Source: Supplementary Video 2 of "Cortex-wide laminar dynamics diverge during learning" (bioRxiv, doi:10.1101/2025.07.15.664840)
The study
Head-fixed mice learn over 5–8 days to lick for one of two sandpaper textures touched with their whiskers. The authors use wide-field calcium imaging through the intact skull over the dorsal left hemisphere. GCaMP6f is expressed in excitatory neurons of layer 2/3 (Rasgrf2 line) or layer 5 (Rbp4 line), in separate mice.

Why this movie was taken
It shows computed "learning maps", not raw fluorescence. Each pixel's colour is the correlation (r) across training between the mouse's performance (d′) and that pixel's calcium response (ΔF/F) at that moment in the trial. Positive r means the response rises with learning, negative that it falls. Top: one example L2/3 mouse; bottom: one L5 mouse (the legend says left and right). Colour range is −0.5 to 0.7; no colour bar or area labels are visible in the frames seen. The printed clock is trial time, apparently relative to the texture stopping at the whiskers; it runs from −3 s (baseline) to 2 s. The corrected imaging rate is 10 Hz.

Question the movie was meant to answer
Where on the cortex, and when in the trial, is activity correlated with learning, and does this differ between the layers?

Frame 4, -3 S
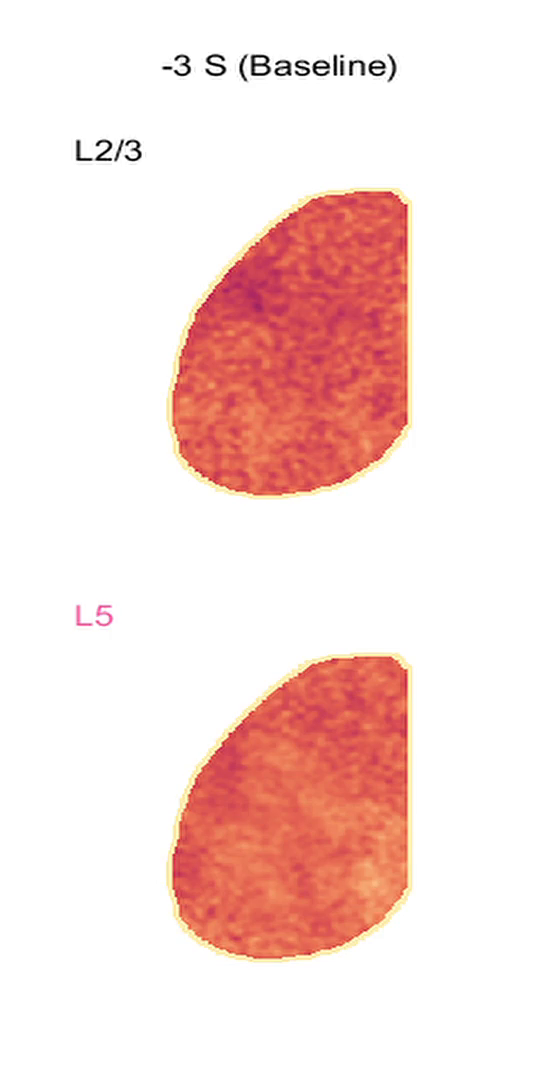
The system is the dorsal cortex of the left hemisphere in mice learning to tell textures apart by touch. Whisker input normally travels through brainstem and thalamus to barrel cortex. L2/3 excitatory neurons there and elsewhere pass signals mainly between cortical areas, while L5 neurons also drive striatum, thalamus, brainstem and other subcortical targets, so plasticity could reshape the two layers differently. GCaMP6f reports spiking-related calcium in each population; in L5 mice, much of the light probably comes from apical dendrites near the surface. The experiment asks where and when these responses rise or fall as d′ improves, so each map shows change over days of training, not momentary firing.

Three seconds before the texture stops, neither layer shows a strong, sharply bounded learning-related area. Lighter means higher r, as the study's description of its maps implies, so both hemispheres start grainy and weakly positive almost everywhere, averaging about 0.2. L2/3 is slightly lower at its anterolateral edge, and L5 slightly higher posteromedially, probably near retrosplenial or medial visual cortex. A weak positive link with so little regional structure could reflect chance correlation over limited training, or slow shifts in arousal or anticipation. With one mouse per layer, the biases cannot yet be called layer differences.

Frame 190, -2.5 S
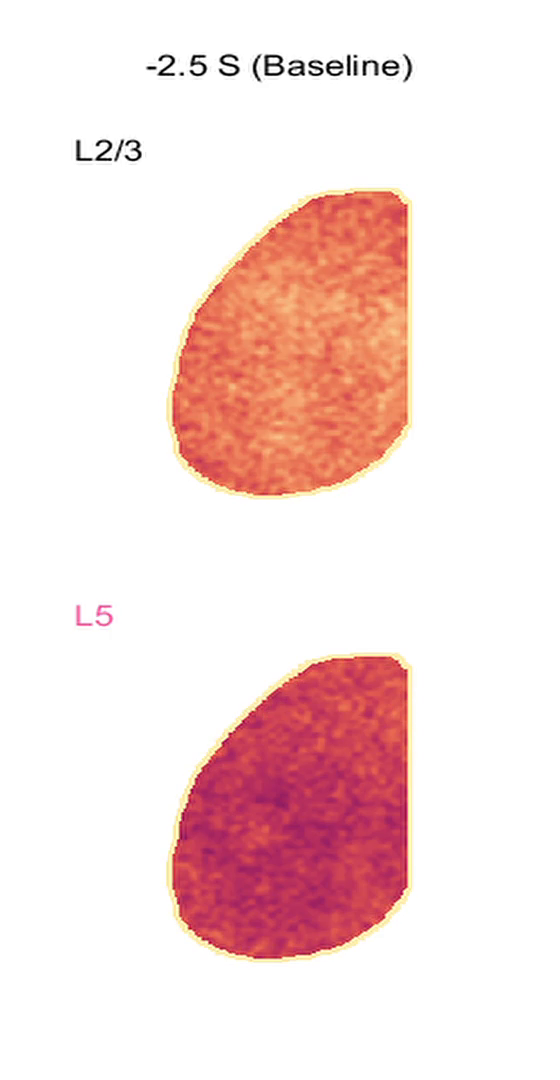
Before touch, neither layer has yet shown a stable, area-specific link to learning. Correlations instead drift up and down across nearly the whole hemisphere. L2/3 first weakens to an average r near 0.13, then jumps to about 0.3 within 0.1 s, while L5 stays near 0.3 until it falls to almost zero over the last 0.2 s. The swings reverse within a few tenths of a second and keep no consistent regional shape. Plasticity in a particular circuit should instead recur in the same area from one moment to the next.

Such broad shifts probably come from activity shared across cortex, such as arousal or fidgeting, or from residual blood-flow signals, correlated by chance with d′ over limited training. In the study's activation maps, ΔF/F is nearly flat at this time in both naive and expert mice, so r here reflects only small residuals that can easily change. The opposite end states of L2/3 and L5, in separate mice, are therefore not evidence of layer-specific learning. The earlier regional biases now look like chance: L2/3's low anterolateral patch is gone, and L5's posteromedial patch has lost its advantage.

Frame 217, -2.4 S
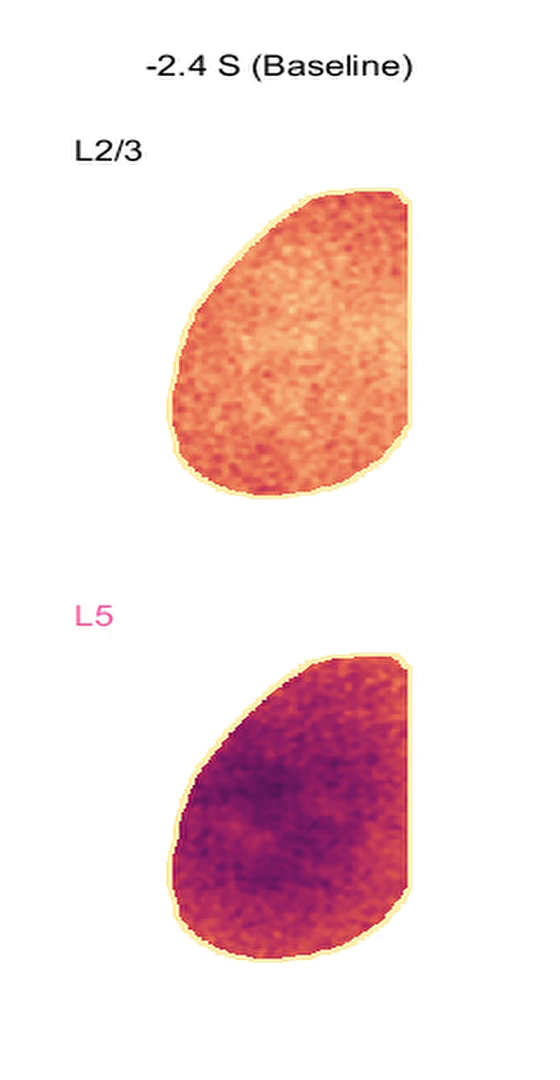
L5 now moves from a nearly uniform drop toward a regional pattern, with the link between activity and performance falling most across central and lateral cortex and least along the midline and posterior margin. The low zone probably includes limb and face somatosensory cortex and adjoining motor cortex, while retrosplenial and posterior visual areas are relatively spared. A less affected lateral island might lie in or near barrel cortex, but without area borders this is a guess.

The low zone is only weakly negative, about −0.1 to −0.25, so sensorimotor L5 may be slightly less active at this trial moment on better-performing days, perhaps because the mouse fidgets or whisks less while waiting. Chance or residual blood-flow signals remain possible. L2/3 barely changes, staying slightly higher centrally and toward the midline.

My earlier statement that the drifts lack a consistent regional shape now needs qualifying: this L5 pattern was faintly present 0.1 s earlier, and its medial–posterior advantage has returned. It must persist before it counts as learning-related.

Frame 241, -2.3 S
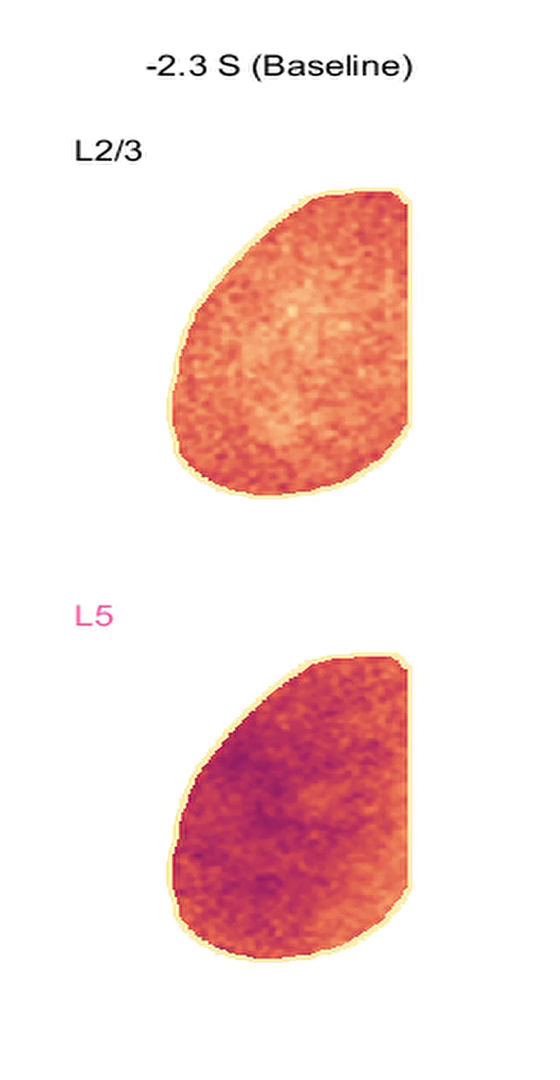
L5's link to performance rebounds across almost the whole hemisphere within 0.1 s, so most of the preceding drop was a brief shared shift rather than a lasting sensorimotor effect. Part of the spatial pattern survives: anterolateral and central cortex, probably face and limb sensorimotor areas, stay relatively low, while the posteromedial margin, probably retrosplenial and medial visual cortex, is highest.

L5 may therefore combine a fast, cortex-wide fluctuation, perhaps from arousal or movement, with a steadier lateral-to-medial gradient. This gradient could reflect less waiting-period movement on better days, but GCaMP6f signals outlast one 0.1 s frame, so neighbouring maps are not independent tests and chance remains possible.

The less affected lateral island no longer stands out, which weakens my guess linking it to barrel cortex. L2/3 dips slightly, mainly toward the midline, leaving only a faint central high; neither layer yet shows a convincing learning-related area.

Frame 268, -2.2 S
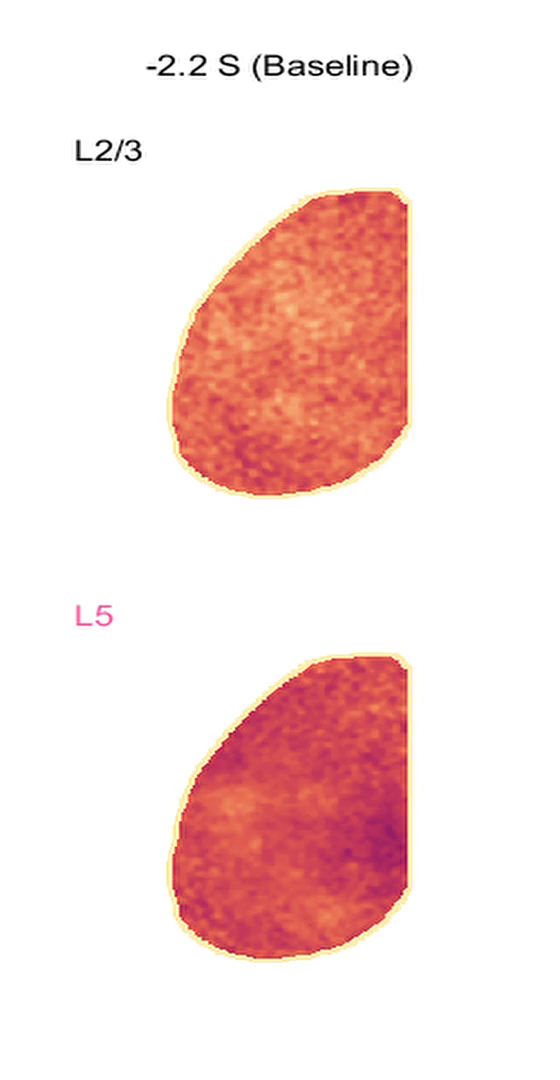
L5's medial-to-lateral gradient reverses within 0.1 s, while its average link to performance hardly changes. The posteromedial margin, probably retrosplenial and adjoining medial visual cortex, goes from highest to lowest, falling from about 0.3 to just below zero, while lateral and central somatosensory territory rises. The anterior midline does not join this fall. This corrects my suggestion of a steadier lateral-to-medial gradient, and weakens the idea that calmer waiting on better days suppresses sensorimotor L5, since that should outlast a single moment.

In other wide-field studies, medial and somatosensory networks fluctuate partly independently. Small leftovers of such activity, correlated by chance with d′ across limited training, could produce this flip. Because r ignores response size, tiny ΔF/F differences can swing it widely. Ordinary blood-flow responses are probably too slow to explain the switch alone, though pulsation near midline vessels might contribute.

A modest lateral high reappears, possibly near barrel cortex, but it must recur to matter. L2/3 keeps its faint central high with little change, so neither layer yet shows a stable learning-related area.

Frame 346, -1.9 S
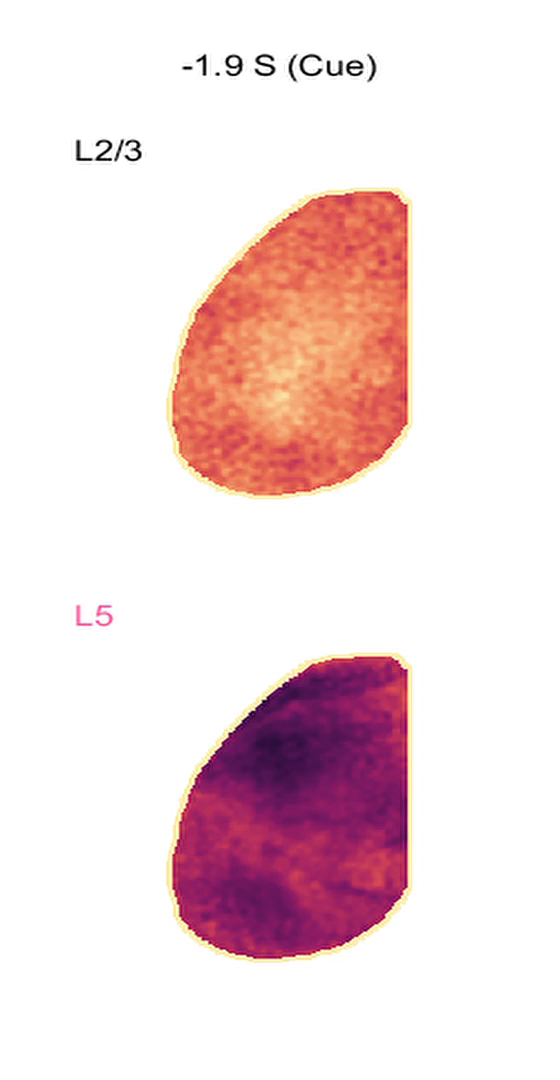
As the auditory cue begins, L5's cortex-wide fluctuations give way to a deeper, more structured drop in the link between activity and performance. It starts anterolaterally at −2 s, then within 0.1 s spreads across frontal and motor cortex, reaching about −0.5, with a second, shallower low in posterolateral cortex, probably visual. L2/3 instead gains most in a posterior-central patch, probably posterior parietal association cortex, behind the faint central high that preceded the cue.

L5's frontal cue response therefore shrinks as d′ improves. The study's activation maps, apparently from the same mice, agree: frontal L5 rises after the cue in the naive mouse but not in the expert. Better-performing days may bring less startle or premature movement; in an earlier study of this task, licking in the cue period fell with learning (PMC7142160). L2/3 parietal cells might instead come to link the cue with the expected texture. The size of this response makes baseline noise an unlikely source, though thin vessel-like streaks leave room for brain movement or blood signals. The lateral L5 high has dissolved into a broader band with r near zero, further weakening the barrel-cortex guess.

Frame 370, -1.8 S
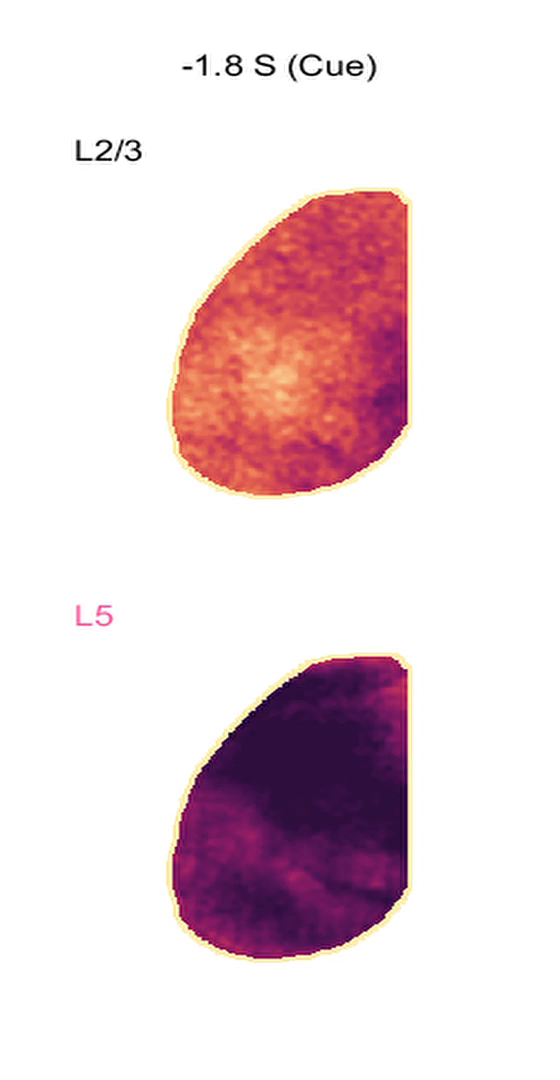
L5's cue-period response becomes more strongly tied to learning. The low link deepens in the same frontal-motor territory and spreads medially and backward to the midline within 0.1 s; r is now negative across the whole hemisphere. Much of the low looks flat, at the scale's −0.5 floor, so its true depth is hidden. Growth in place since the cue favours a cue-evoked response that shrinks as d′ improves over chance flicker, although GCaMP6f's slow decay links neighbouring frames. Learned restraint of movement or a fading startle response could produce it. A lateral-to-posteromedial band and the anterior midline are less affected, so the change is not uniform across cortex.

L2/3 also weakens across most of the hemisphere, its average r halving to about 0.15. The posteromedial margin, probably retrosplenial cortex, turns weakly negative and frontal cortex falls close to zero, while the posterior-central high and the cortex lateral to it hold their ground. The layers therefore share part of this fall, but L2/3 spares sensory-association cortex. In an earlier L2/3 study of this task, retrosplenial cue responses were also suppressed with learning (PMC7142160). The spared zone may include barrel cortex, making my parietal label less secure.

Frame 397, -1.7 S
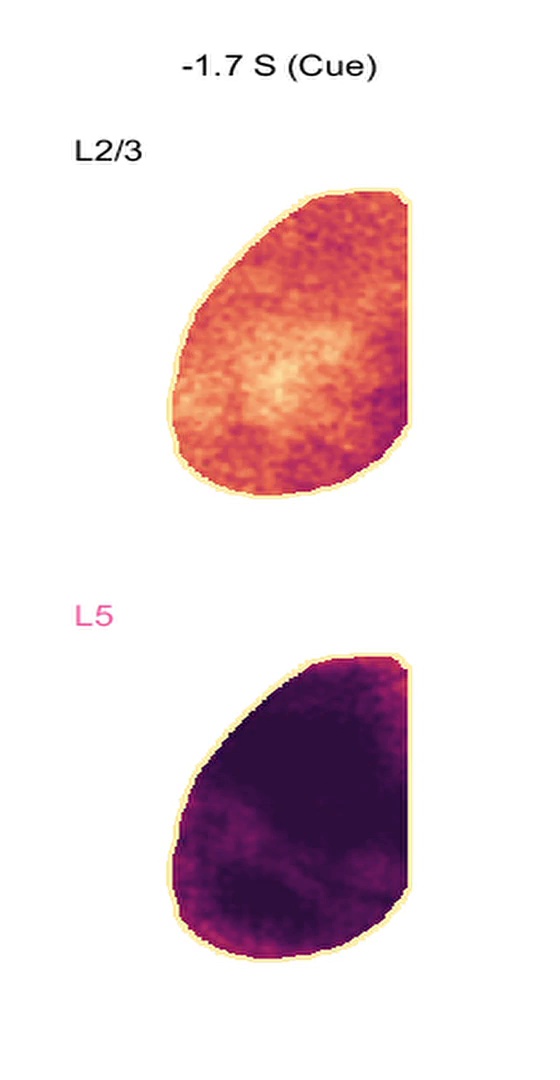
L2/3's positive link to learning now strengthens and extends from the central-posterior patch anteromedially, probably into trunk and hindlimb somatosensory or adjoining parietal cortex, with a smaller high at the lateral margin. The core has kept its place since the cue began, which favours a learned cue response over drifting noise. Better-performing days may engage these areas more through expectation of touch or through posture and whisking. The frontal dip partly recovers and the midline low retreats toward the posterior margin, so my suggestion that learning redistributes L2/3 activity away from these regions weakens; only the posteromedial low persists.

L5 goes the other way: its second low, probably in visual cortex, deepens into a distinct pool, and the band separating it from the saturated frontal-motor low fades. A cue response that shrinks with d′ therefore now spans both sensory and motor L5, so motor restraint alone is a less complete explanation; lower arousal or habituation to the cue could contribute. The anterior midline remains relatively spared.

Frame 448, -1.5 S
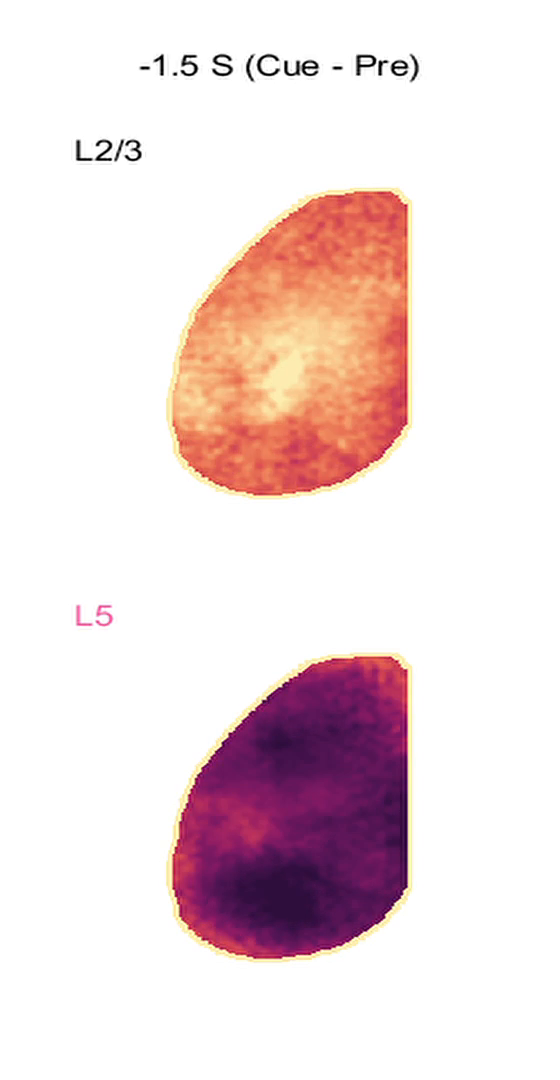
L5's single broad cue effect now separates into parts with different time courses. The frontal-motor core comes off the scale's floor over 0.2 s, leaving only a small saturated remnant, although frontal cortex as a whole stays clearly negative at about −0.4. The probable visual-cortex low, with adjoining parietal cortex, stays at about −0.5. One global drop in arousal would be expected to release both together, so that explanation weakens somewhat. Frontal L5 may carry a brief cue-onset or movement response that shrinks with learning, and posterior L5 a longer-lasting one. Lateral cortex recovers most, around an island that was already faint at −1.7 s. The island overlies the site that texture touch activates in the study's activation maps, reviving the barrel-cortex guess. Its r is near zero; those maps show little cue response there in either naive or expert mouse, so there is little to lose.

L2/3's positive link keeps building toward the pre-touch period: the central-posterior core intensifies in place, and its surroundings rise too. Growth as L5's frontal effect begins to fade fits anticipation of touch better than a brief cue response, though posture or whisking could contribute. The posteromedial low largely fades, so my claim that it persists no longer holds.

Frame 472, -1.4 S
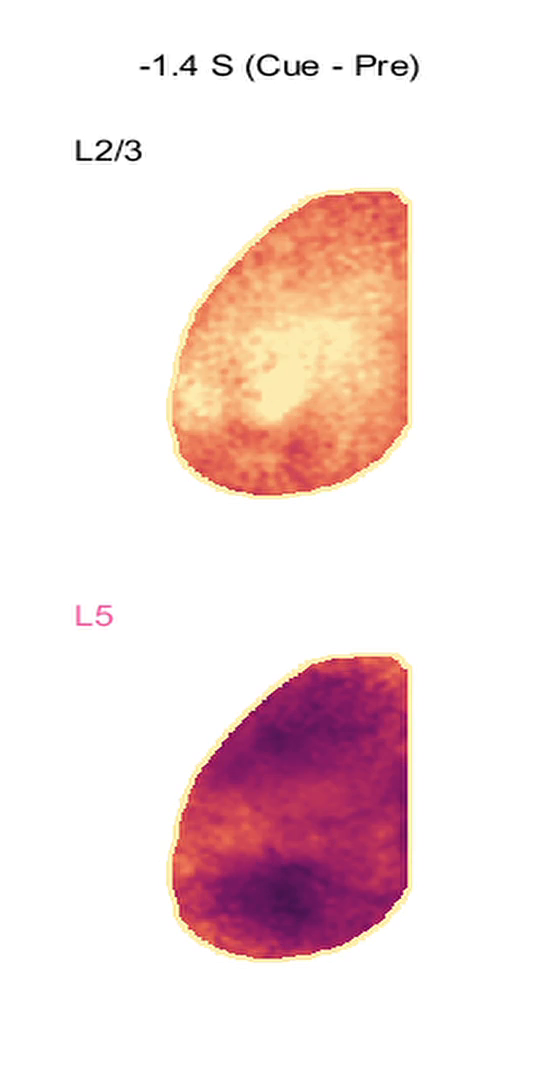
L5's cue-linked loss of activity with learning now lifts across the whole hemisphere, including the probable visual-cortex low, which shrinks to a smaller core. This corrects my reading of that low as clearly longer-lasting: it merely lags the frontal one by about 0.2 s, so a shared factor such as arousal or movement regains weight, with regional differences on top. The most recovered tissue is still the lateral island, possibly barrel cortex, now joined to a band running medially through central somatosensory territory. The island's link has already turned weakly positive, at about 0.15, while the central band is near zero. Its repeated lead during recovery supports a real regional difference.

L2/3 keeps building its positive link. The central core widens anteromedially and the lateral patch strengthens, while a small posterior spot, probably visual cortex, stays lower. The core is flat at the 0.7 ceiling, hiding its peak. Continued growth favours learned anticipation of touch, perhaps with whisking or posture, over a brief cue response. Both layers rise together here, so part of this rise could reflect behaviour common to both mice.

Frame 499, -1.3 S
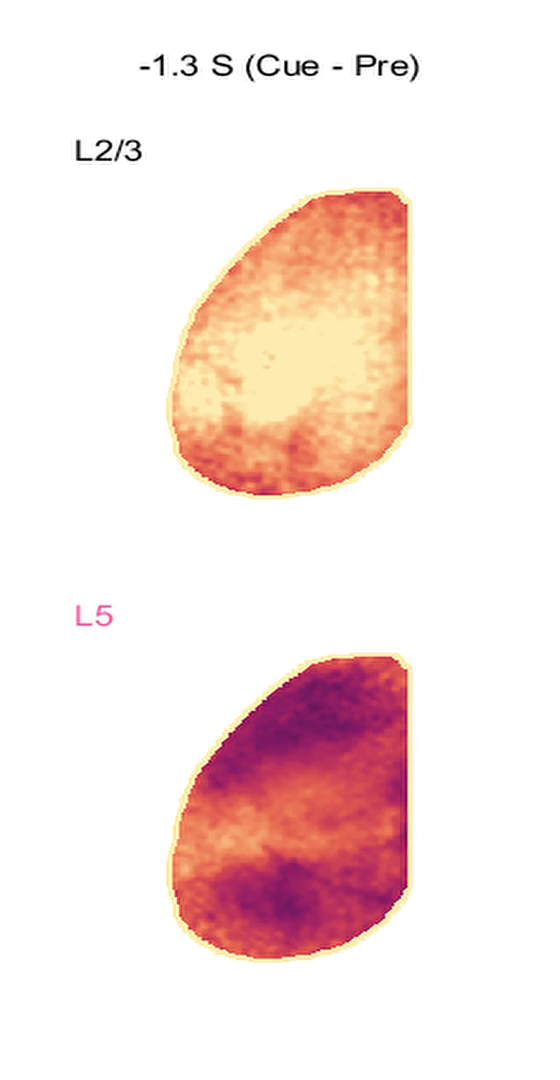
L5 now recovers selectively: a band from the lateral island, spanning barrel cortex and tissue lateral to it, through central somatosensory cortex to the midline rises sharply, while the frontal-motor low barely lifts and contracts to an anterolateral strip. The island's link, weakly positive 0.1 s earlier, reaches about 0.4. Somatosensory L5 may therefore be gaining activity with learning ahead of touch, probably through expectation or anticipatory whisking, while frontal L5 remains reduced, as learned restraint of movement would predict. The strip probably includes orofacial cortex; in a delayed-licking task, suppression there helped withhold early licks (PMC8285666). The posterior low keeps fading, so my idea that it simply lags the frontal one no longer holds, and a single shared factor explains the pattern less well.

L2/3's high spreads outward from its core toward the lateral patch and midline, though saturation hides any further rise inside. The patch lies at the lateral margin, so it may be auditory rather than barrel cortex. Posterior and anterior margins stay lower. The two layers now overlap in somatosensory territory and differ most frontally, but with one mouse each, shared whisking or posture remains possible.

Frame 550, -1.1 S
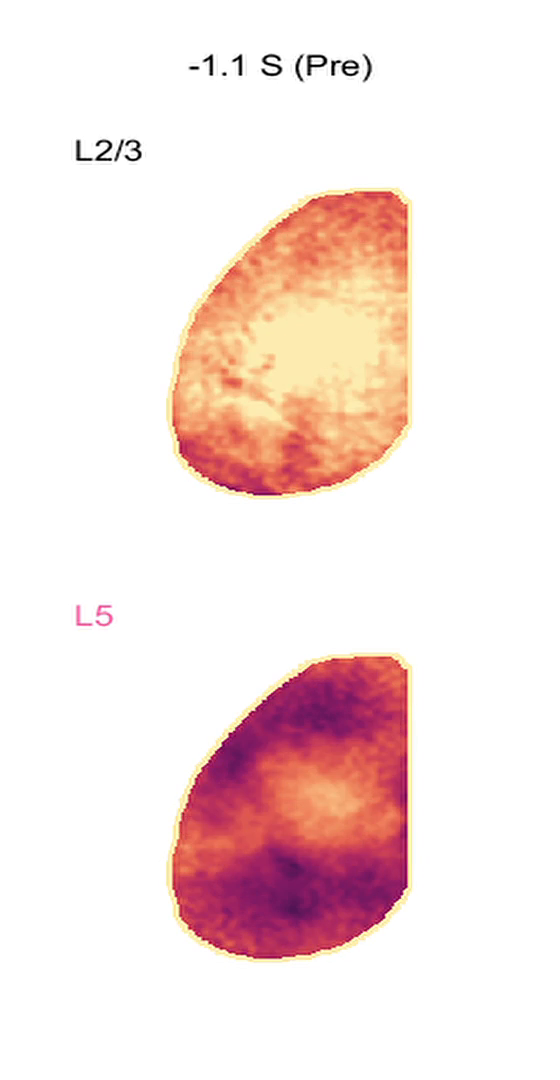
As the trial passes from the cue into the pre-touch period, both layers shift their positive link to learning from lateral cortex toward a central-medial zone, probably trunk and limb somatosensory or adjoining motor cortex. In L5 the lateral island fades over 0.2 s, from about 0.4 to 0.2, while this medial focus strengthens to nearly 0.5. In L2/3 the lateral patch weakens and breaks up, and the saturated core retreats medially, so the two highs now largely overlap. Because the fading includes barrel cortex in L5, whisker anticipation explains this phase less well; the part at the lateral margin, possibly auditory cortex, could instead be an ebbing cue response. Learned postural or forelimb preparation for the texture's approach fits the medial focus better, and could be common to both mice.

L5 is also sharply divided: its posterior low deepens and spreads to the midline, probably across visual and retrosplenial cortex, so my statement that it keeps fading was premature. The frontal low splits into frontal and anterolateral parts as the central high expands forward. L2/3 weakens posterolaterally too, though its thin lateral streaks suggest some vessel contribution.

